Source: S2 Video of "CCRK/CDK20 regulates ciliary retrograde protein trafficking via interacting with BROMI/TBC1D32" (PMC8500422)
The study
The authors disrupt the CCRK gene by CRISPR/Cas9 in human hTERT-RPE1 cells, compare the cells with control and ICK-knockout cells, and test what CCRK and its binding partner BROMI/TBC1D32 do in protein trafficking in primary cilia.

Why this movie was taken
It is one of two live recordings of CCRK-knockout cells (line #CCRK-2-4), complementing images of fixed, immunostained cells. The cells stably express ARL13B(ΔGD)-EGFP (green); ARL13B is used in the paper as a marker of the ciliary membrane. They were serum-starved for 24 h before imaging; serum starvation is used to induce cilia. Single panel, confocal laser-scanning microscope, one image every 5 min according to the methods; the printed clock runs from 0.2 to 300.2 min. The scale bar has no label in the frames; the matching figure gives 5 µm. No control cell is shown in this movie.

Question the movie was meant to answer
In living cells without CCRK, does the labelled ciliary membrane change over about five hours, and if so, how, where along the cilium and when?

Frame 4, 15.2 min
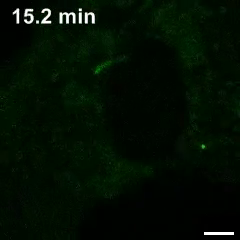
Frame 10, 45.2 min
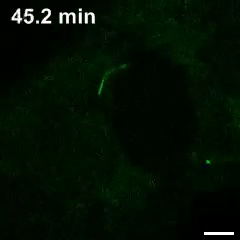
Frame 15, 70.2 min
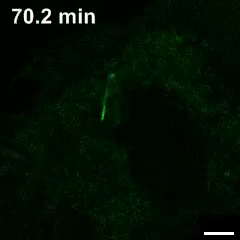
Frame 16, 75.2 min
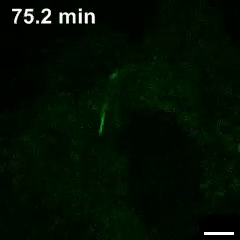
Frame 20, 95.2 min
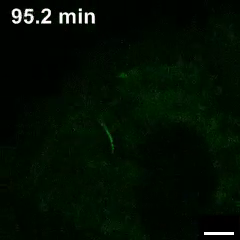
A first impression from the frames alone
A mid-length hinge appears before the first loss and roughly predicts the length of shaft that survives. Seen: from about 40 to 60 min the cilium is a straight, brighter proximal rod joined at a sharp elbow to a dimmer distal segment that ends in the knob. The elbow lies about 4 to 4.5 µm from the presumed base. After the knob is left behind, the bright shaft is again about 4 to 5 µm. The distal half was already the dimmer part at 15 to 30 min. The second bulb shows a similar kink at 125 min, when it sits to the side of the shaft end instead of in line with it. Inference: the distal 2 to 3 µm may be mechanically different, perhaps a membrane tube with a thin or missing axoneme, so the shedding site was set well before release. The notes treat the dimming as tilt and do not link the elbow to the later break. Tilt could still cause the dimming, but it does not by itself predict the match in length.

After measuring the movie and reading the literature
Cilium's bend is real, not a break mark
A cilium in a CCRK-deficient cell shows a sharp bend before it sheds its tip, and the bend roughly matches the length that survives in that one event, but in the one companion movie the bend shifted along the cilium and did not match, so two events give no support for a built-in break point.

Two tests the hinge claim needs could not be run: live tubulin to show where the axoneme ends, and elbow against break position in many cilia. Only two releases were traced, and the match holds in one of them.

The elbow itself is real. From 30 to 60 min, in 7 of 7 frames, this CCRK-knockout cilium bends by about 40-50° between a straight proximal rod and a distal part ending in a knob. Two of three estimators place it about 3.2 µm from the base at 40 min and 4.5-5.0 µm at 50-60 min; the third shifts only from 3.9 to 4.7 µm. From 50 to 65 min the elbow travels with the base, as a material hinge would. Brightness falls gradually with no step at the elbow, and the tip was bright at the start, which suits tilt or focus.

The numerical match is loose. The shaft just after release measures 2.6-3.1 µm at half-maximum or 3.8-4.3 µm at 3 SD, and about 5 µm later. By 110-120 min a dim spot lies about 7 µm from the base, in line with the later second bulb; whether that membrane survived or regrew is unknown.

The companion movie counts against the prediction. A bend precedes release there too, but at 12 of 12 time points over 55 min it stays at one place in the image while its distance from the base grows from 1.0 to 7.2 µm; the shaft seen after release is about 4-5 µm (the latter noisy). That bend is not a mark on the cilium. In S2, however, the elbow is not fixed in the image, so one pivot model does not cover both movies.

In 2 of 2 analysed releases base-to-knob length rises beforehand (7.0 to 9.7 µm; 5.3 to 10.4 µm). Against traction, the S1 length falls to 8.7 µm just before separation, and the second S2 bulb shows no net lengthening to 155 min. Anchoring and tension were not measured, and tilt may change apparent length.

The paper reports tip release and "bending or winding" cilia but, in what I read, analyses neither elbow nor break position; its Fig 2T shows only the later release. In two fixed knockout insets acetylated tubulin reaches nearly to the tip or into the kink. The nearest paper opened reports bending with decapitation in CCDC66-depleted cilia; another excluded basal cilia because the substrate deforms them. I put an externally imposed bend at about 55% and a structural hinge at about 15%. What remains is an ordinary bend with a loose match in one of two cilia.

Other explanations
1. Fixed structural hinge where the axoneme ends (about 15%). FOR: 1 of 2 releases; elbow 4.3-5.0 µm at 50-65 min, close to a surviving shaft of 3.8-5.4 µm at 3 SD; elbow moves with the base in frames 11-14; distal part appears to stretch. AGAINST: the S1 bend moves by about 6 µm along the cilium and does not match; no brightness step; in the #CCRK-2-4 inset viewed acetylated tubulin reaches almost to the tip, and in the kinked #CCRK-1-1 inset it passes into the kink (two fixed cilia, low resolution). The deciding test, live tubulin, cannot be run here.
2. Tilt or focus (about 60% for the dimming; about 20% as the whole explanation). FOR: tip bright at 0.2 min, faded in about 10 min, returned as a bright knob; no z-stack is mentioned. AGAINST: a 40-50° in-plane bend.
3. Buckling under cargo or actin before tip release (about 5%). Bending with decapitation is reported in CCDC66-depleted cilia with RAB7 accumulation. Not tested here.
4. Tracing or compression artefact (below 5% for the elbow): three estimators and direct viewing agree.

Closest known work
Nearest opened: PMC12324684 (passages). CCDC66-depleted IMCD3 cilia shed vesicles and fragments, and a few with RAB7 accumulation show bending and decapitation. Same: bend with tip loss. Differs: gene, cell type, no bend position compared with surviving length. What is left as new is only the track of a bend along two CCRK-knockout cilia, with a match in 1 of 2.
PMC8500422 (opened, source): same cells and tip release, bending mentioned, no link.
PMC6219037 (passages): Arl13b:GFP glioma cilia lose tips, sometimes pieces of about 1-5 µm; cites excised tips lacking acetylated tubulin in RPE and other cells. No bend or pivot.
PMC6699714 (passages): mostly whole-cilium shedding, some distal detachment; basally facing cilia excluded because the substrate deforms them.
PMC11724091 (passages): ARL13B foci extend about 0.5 µm past the axoneme in BBS4-knockout RPE1 cilia, shorter than the proposed 2-3 µm tube.
PMC7105448 (search result only): persistence length of cilia depends on length.

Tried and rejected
A fixed bright/dim boundary at the elbow: rejected, graded profile, half-maximum point 1.8-5.0 µm. A constant elbow distance over S2 frames 9-13: contradicted by two of three estimators, not within frames 11-14. A pivot fixed in the image as the general rule: holds in S1 only, not in S2. My first tracing script crashed; the first S1 shaft script failed on several frames (end of) and was replaced by a check, still noisy at 110-120 and 140 min. S1 repeats each time point about 10 times, so frames were averaged. S2 frames 58-59 and 62-73 are near-black and were not used. Tracing the later S2 releases was not done: I had no tool calls left.

